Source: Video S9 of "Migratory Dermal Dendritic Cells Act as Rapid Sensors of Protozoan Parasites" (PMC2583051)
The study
The authors use intravital two-photon microscopy in the ear skin of living, anaesthetised mice to film dendritic cells, immune cells that sample their surroundings, in the epidermis and dermis. They compare undisturbed skin with skin given bacterial LPS, the protozoan parasite Leishmania major or inert beads.

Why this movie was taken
It is one of the close-up views of a single dermal dendritic cell in parasite-injected skin. The mouse is CD11c-YFP, so dendritic cells are yellow. The parasites are L. major promastigotes (the flagellated stage), Friedlin strain, expressing DsRed2 (red), injected into the dermis in a very small volume of saline. Single panel; each frame is a maximum projection of a 24 µm stack, taken every 30 s. The printed clock (hh:mm:ss) runs from 0 to 25 min; the time since injection is not stated for this movie. Scale bar 12 µm.

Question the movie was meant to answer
How do the shape and position of a dermal dendritic cell change over time when parasites are nearby, and how, if at all, do cell and parasites interact?

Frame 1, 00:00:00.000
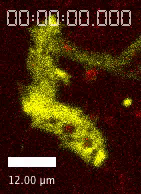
A dermal dendritic cell is a sentinel: actin-driven processes probe the matrix, receptors capture particles, and the membrane closes around them to form phagosomes. From other work, such cells can then process antigen and carry it to lymph nodes to prime T cells. *L. major* promastigotes, normally deposited here by sand flies, survive by entering phagocytes, so uptake can serve host defence or the parasite. The movie asks whether this cell moves, reaches for parasites, or ingests them.

The cell already looks engaged. Its YFP-filled body is bent and stretched over roughly 40 µm, and a short, bright process about 4 µm long points toward a compact DsRed2 parasite still several micrometres from its tip. Whether that process is directed or simply exploratory cannot be judged from one frame. In the lower body, small cavities exclude YFP, and at least two contain DsRed2 signal, so these are probably vacuoles holding parasites or parasite material taken up before filming. Because depth is collapsed, internalisation is likely rather than proven.

A dimmer, forked YFP-positive process runs from the upper body past the free parasite; it may belong to this cell or a neighbour. The small detached YFP body could be a cell fragment or a process cut off by the imaged volume.

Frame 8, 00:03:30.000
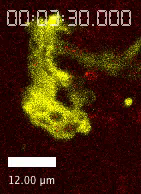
The dendritic cell is remodelling in place, withdrawing its lower end while putting out new membrane on the side nearest the free parasite. The lower tip pulls back steadily by roughly 8 µm (about 2 µm/min) while the upper body stays put, so this is retraction rather than whole-cell migration; actomyosin contraction and loss of adhesion at that end probably drive it. The DsRed2-containing cavities shift and crowd together with the withdrawing cytoplasm, which strengthens the case that they are internal vacuoles.

From the short process, a faint arm extends within the first minute and by 2 min appears to meet the lower body, enclosing a gap. It then broadens into a dim veil, probably a thin actin-driven lamella holding little YFP. The gap holds no clear DsRed2 signal, so this is not evident parasite capture. The free parasite has hardly moved, and the veil's edge lies only a few micrometres away without clear contact; directed reaching remains possible, but exploratory ruffling would look the same.

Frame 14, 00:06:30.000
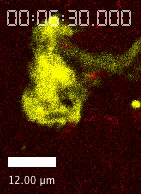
The dendritic cell is gathering its cytoplasm into a compact mass beside the free parasite. The lower end keeps withdrawing, but more slowly (about 3 µm in 3 min), while the upper tip stays anchored. YFP brightens and thickens at the base of the short process, which from about 5 min merges into a broad shoulder as the upper body thins. Contraction pushing cytoplasm forward would explain this, although rounding or tilting in depth would also brighten the projection.

The withdrawing edge appears to leave one item behind. The DsRed2-containing cavity nearest that edge shows a gap in its outer rim at 4:00, and from 5:30 a faint DsRed2 patch lies just outside the cell, within about 1 µm of the same place. That item was probably never sealed inside. Another DsRed2 spot does travel with the cytoplasm until 6:00, then becomes indistinct, which does not establish digestion.

The veil's leading edge changes shape, and by 6:30 faint YFP borders the barely displaced parasite; first contact by a thin sheet is possible, but there is no engulfment. A further DsRed2 spot, at the forked process's base, shifts about 2.5 µm along that process toward the upper body, so it may be cargo of whichever cell owns the process.

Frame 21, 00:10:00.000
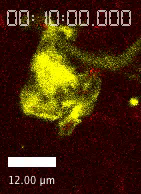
The dendritic cell switches from withdrawing its lower end to putting out a process there, apparently around the DsRed2 item its edge had just uncovered. By 8:00 a YFP-bright strut has grown down beside that patch, and from 9:00 a thin YFP rim about 4 µm wide surrounds the signal and persists to 10:00. The DsRed2 stays nearly still while YFP arrives, so the cell is probably building an actin-driven phagocytic cup. Closure is unproven, and overlap in depth remains possible.

The veil also advances, by about 3.5 µm, into a rounded sheet that borders the free parasite, which shifts only about 1 µm and is not engulfed. Weak DsRed2 appears at the shoulder from 8:00 to 9:30, then within the veil at 10:00; whether this is one internalised particle is uncertain.

The dim forked process now looks more like a neighbour's. Its DsRed2 spot moves on toward the upper body and is lost behind it after 8:00; a DsRed2 spot emerges beyond the upper tip at 9:30–10:00, where dim YFP has appeared since about 8:30. If these are one item, it has travelled past this cell rather than into it.

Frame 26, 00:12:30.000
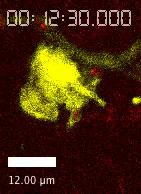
The dendritic cell swaps its broad veil for a narrow process that follows a moving DsRed2 item. A small DsRed2 spot touches the veil's margin at 11:00 and then moves outward, by nearly 2 µm at 12:00 and probably a further 3 µm at 12:30, when it is faint. From 11:30 the shoulder sharpens into a YFP-bright process that reaches about 8 µm by 12:30, mostly in the last 30 s, along the same line and with its tip about 2 µm behind the spot. This looks like pursuit of a moving parasite, although an unseen YFP-poor leading edge could be pushing it. Such speed suggests actin assembly plus cytoplasmic flow, though part may be an uncovered veil strut. The veil thins to a short branch beneath the larger, largely stationary parasite.

The suspected phagocytic cup moves about 4 µm toward the body as a cleft opens beside it. DsRed2 and its YFP rim travel together, strengthening the case that the material is held, if not sealed inside.

The upper tip withdraws about 5 µm, so it was not a lasting anchor. The dim process stays behind and continues past the cell, with a DsRed2 spot parked in it beyond the former tip, so it more likely belongs to a neighbour.

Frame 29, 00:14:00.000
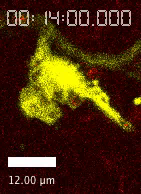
The dendritic cell drives its new process outward, catches up with the DsRed2 item ahead of it and appears to capture it at the tip. The process lengthens by about 9 µm in 90 s, slowing slightly, and thickens with YFP, so cytoplasm is filling it, probably behind actin-driven growth. The spot moves about 5 µm farther out between 12:30 and 13:30 while the tip closes the gap from about 2 µm to contact. By 14:00 YFP surrounds the spot, which has barely moved in those last 30 s. Arrest on contact suggests a small phagocytic cup, though overlap in depth remains possible. The larger parasite, still beside the process's base, is not engulfed.

Meanwhile the lower strut withdraws by about 5 µm and its DsRed2 moves about 3 µm toward the body, ending in a rounded, YFP-rimmed pocket. This further supports uptake, with the cell hauling in one item while reaching for another.

The upper body narrows into a stalk that touches the dim process in projection. That process nevertheless shows its own traffic: its DsRed2 spot moves about 5 µm farther away from this cell between 12:30 and 13:30, into dim YFP beyond it, as expected for a neighbour's cargo.

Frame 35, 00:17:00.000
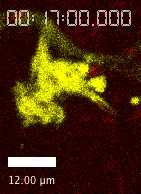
The dendritic cell is reeling in its distal catch while building two lobes around the larger free parasite. From 14:30 the DsRed2 spot travels back along the long process, about 8 µm in all. It starts moving while the process tip remains extended and thins to a thread; only after 16:00 does the tip withdraw by about 6 µm. Cargo moving ahead of its tip supports capture, probably by retrograde actin flow or vesicle transport, although the spot is faint mid-course and sealing is unproven.

Beneath the free parasite, the small branch grows from 15:00 into a thick, YFP-filled knob. A second lobe rises from the shoulder after 16:00, so by 17:00 the nearly immobile parasite is flanked on two sides. This looks like an early, open phagocytic cup, and favours local targeting over random ruffling.

The lower pocket is absorbed into the body by 15:00. A faint DsRed2 spot in the cell's centre at 17:00 could be ingested material, but I cannot trace its origin.

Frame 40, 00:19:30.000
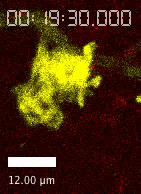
The dendritic cell brings its catch back to the body, then shifts its protrusions around the larger free parasite. The long process collapses by about 6 µm between 17:00 and 18:00, and a faint DsRed2 signal travels roughly 5 µm with it to the cell margin before becoming indistinct. This fits retrieval of captured material. The central DsRed2 spot persists in a small YFP-poor pocket, consistent with a stable phagosome, though not obviously the same cargo.

The upper lobe grows into a finger about 5 µm long, but it passes the free parasite rather than curving over it, and the lower knob shrinks after 18:30. That weakens my earlier reading of a two-lobed phagocytic cup. Yet the parasite's signal dwindles from 18:30 to a speck against the YFP-rich shoulder, which has edged outward slightly. Uptake directly by the shoulder is possible; masking by YFP, bleaching or parasite displacement in depth could look alike.

A new spike appears beneath the shoulder by 18:30, so probing continues while the upper stalk thins.

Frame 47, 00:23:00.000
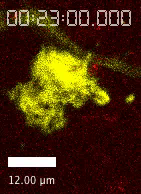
The dendritic cell trades one set of probes for another while the larger parasite stays outside. The finger and the spike flanking the shoulder each lengthen by about 2 µm until roughly 21:00, while the knob beneath the parasite shrinks away by 21:30. The spike has collapsed by 22:00, and the finger withdraws about 4 µm between 22:00 and 22:30. Growth over minutes followed by collapse within a minute or less suggests actin struts that fail to stabilise. Cytoplasm is reinvested in a new process below the shoulder: a small YFP patch, seen apart from the body since 20:00, becomes a continuous, bulb-tipped arm by 23:00, with no clear DsRed2 inside.

The free parasite's DsRed2 reappears distinctly from 22:00 at nearly the same place, so its earlier dimming was probably masking or a shift in depth, not uptake by the shoulder. The central pocket is hidden after 20:00 as saturated YFP covers it; a DsRed2-tinged pocket about 2 µm closer to the shoulder at 23:00 could be the same vacuole, displaced, or another.

The upper stalk is gone by 20:30, yet the dim strand persists past the cell, again favouring a neighbour's process.

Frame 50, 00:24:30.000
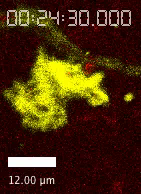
The dendritic cell is building a concave pocket around the free parasite again, this time from below. Within 30 s the base of the bulb-tipped arm puts out a blunt lobe about 3 µm long. By 24:30 it has thickened with YFP rather than lengthened, as expected if cytoplasm fills a rapid actin-driven protrusion. The parasite now lies in the notch between lobe and shoulder, having shifted about 1.5 µm toward the cell as the shoulder edge recedes by a similar amount. Stationary background features barely move, so tissue drift does not explain this; adhesion and pulling on an early cup could, as could the parasite's own movement. Its outer side remains open.

Cytoplasm also redistributes: the upper margin and the flap between the arm and lower body withdraw about 3 µm, while a thin spike stands at the upper edge. The DsRed2-tinged pocket settles by 23:30 almost exactly where the central pocket lay until 20:00, so it is probably the same one, uncovered again, which supports a long-lived internal phagosome. The arm's bulb becomes ring-like around a YFP-poor centre without clear DsRed2, perhaps a fluid-filled vacuole or a folded membrane rather than captured parasite.

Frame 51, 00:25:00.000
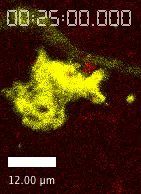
The dendritic cell holds its open pocket around the free parasite as filming ends, without closing it. The lobe broadens with YFP and edges outward by less than 1 µm, so the protrusion is filling rather than curling over its target. The opposite shoulder edge dims and recedes by about 1 µm, but the parasite stays put, which weakens my earlier suggestion that the cell was pulling it inward.

The bulb-tipped arm contracts by about 1 µm and its ring shrinks, probably as cytoplasm flows back into the base and lobe. A DsRed2 speck at the ring's inner edge is too small and brief to call cargo. The DsRed2-tinged pocket near the shoulder persists, still consistent with a phagosome.

Over 25 min, the cell has reshaped locally and apparently retrieved small DsRed2-positive items, while this larger parasite was repeatedly flanked but not visibly engulfed. Without a comparison here, targeted capture is likelier than proven.

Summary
A dermal dendritic cell samples its surroundings by pushing out actin-driven processes, filling them with cytoplasm and retracting those that do not stabilise. Here the cell began stretched over about 40 µm, with DsRed2-containing cavities suggesting earlier uptake (0:00). It withdrew its lower end, apparently leaving one DsRed2 item outside (by 5:30), spread a thin veil toward the larger free parasite and gathered cytoplasm beside it (0:30–10:00). A YFP rim then formed around the item left at the lower edge (8:00–10:00), and both moved into the body by 15:00. A small DsRed2 spot moved about 10 µm outward from the veil's margin (11:00–14:00); a long process grew along the same line, caught up by 13:30 and surrounded it by 14:00. The spot travelled back along the process from 14:30, and the process collapsed by 18:00, consistent with pursuit, capture and retrieval. Protrusions repeatedly flanked the larger parasite (15:00–19:30 and 23:30–25:00), but never visibly closed around it. The cell ended compact and still near its starting place, its protrusions turning over within minutes. A dim process crossing the field, with its own moving DsRed2 spot, most likely belongs to a neighbour.

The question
Partly answered. Shape change is clear: the cell goes from elongated (0:00) to compact with a veil (10:00), to a long process (14:00), to a compact body with short lobes (25:00). Its body shifts and contracts locally, without sustained migration. Interaction is likely: DsRed2 signal and YFP move together at the lower edge (10:00–15:00) and along the long process (13:30–18:00), and the process tracked a moving target, unless it was pushing it. Complete internalisation is unproven in a 24 µm projection, as the item left behind by 5:30 warns, and small spots may be parasite fragments. The larger parasite stays outside, flanked at 17:00 and 25:00. In the paper's bead-only movie, one dermal cell sends no long process to nearby beads over 8 min, but one cell is not a control, so this movie alone cannot show that parasites triggered these movements.

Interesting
1. The larger parasite is compact and stays within about 2 µm, whereas promastigotes of a related species swim at about 18–30 µm/s in liquid (PMC8238501). It may be rounded, dying, matrix-bound or already inside an unlabelled phagocyte, although dermal dendritic cells can take up infected neutrophils (PMC3280984). Low confidence. Test with viability reporters and labelled neutrophils and macrophages.

2. The small DsRed2 spot moves inward from 14:30 at about 3 µm/min, while the process tip withdraws only after 16:00. Cargo transport may therefore be separable from process retraction; the rate lies within that of actin retrograde flow (1–5 µm/min, PMC2518865), though vesicle transport is not excluded. Moderate confidence, because the spot fades mid-course. Test with faster volumetric imaging, an F-actin reporter, a membrane marker and local myosin or microtubule inhibition.

3. Processes grow over minutes, but some collapse within a minute or less, such as the spike and finger near 22:00. Loss of adhesion or a switch to contraction could end unsuccessful probes. Moderate confidence in the timing, low in the mechanism. Test by comparing protrusion lifetimes with and without DsRed2 contact across many cells, including bead controls, alongside F-actin and integrin reporters.

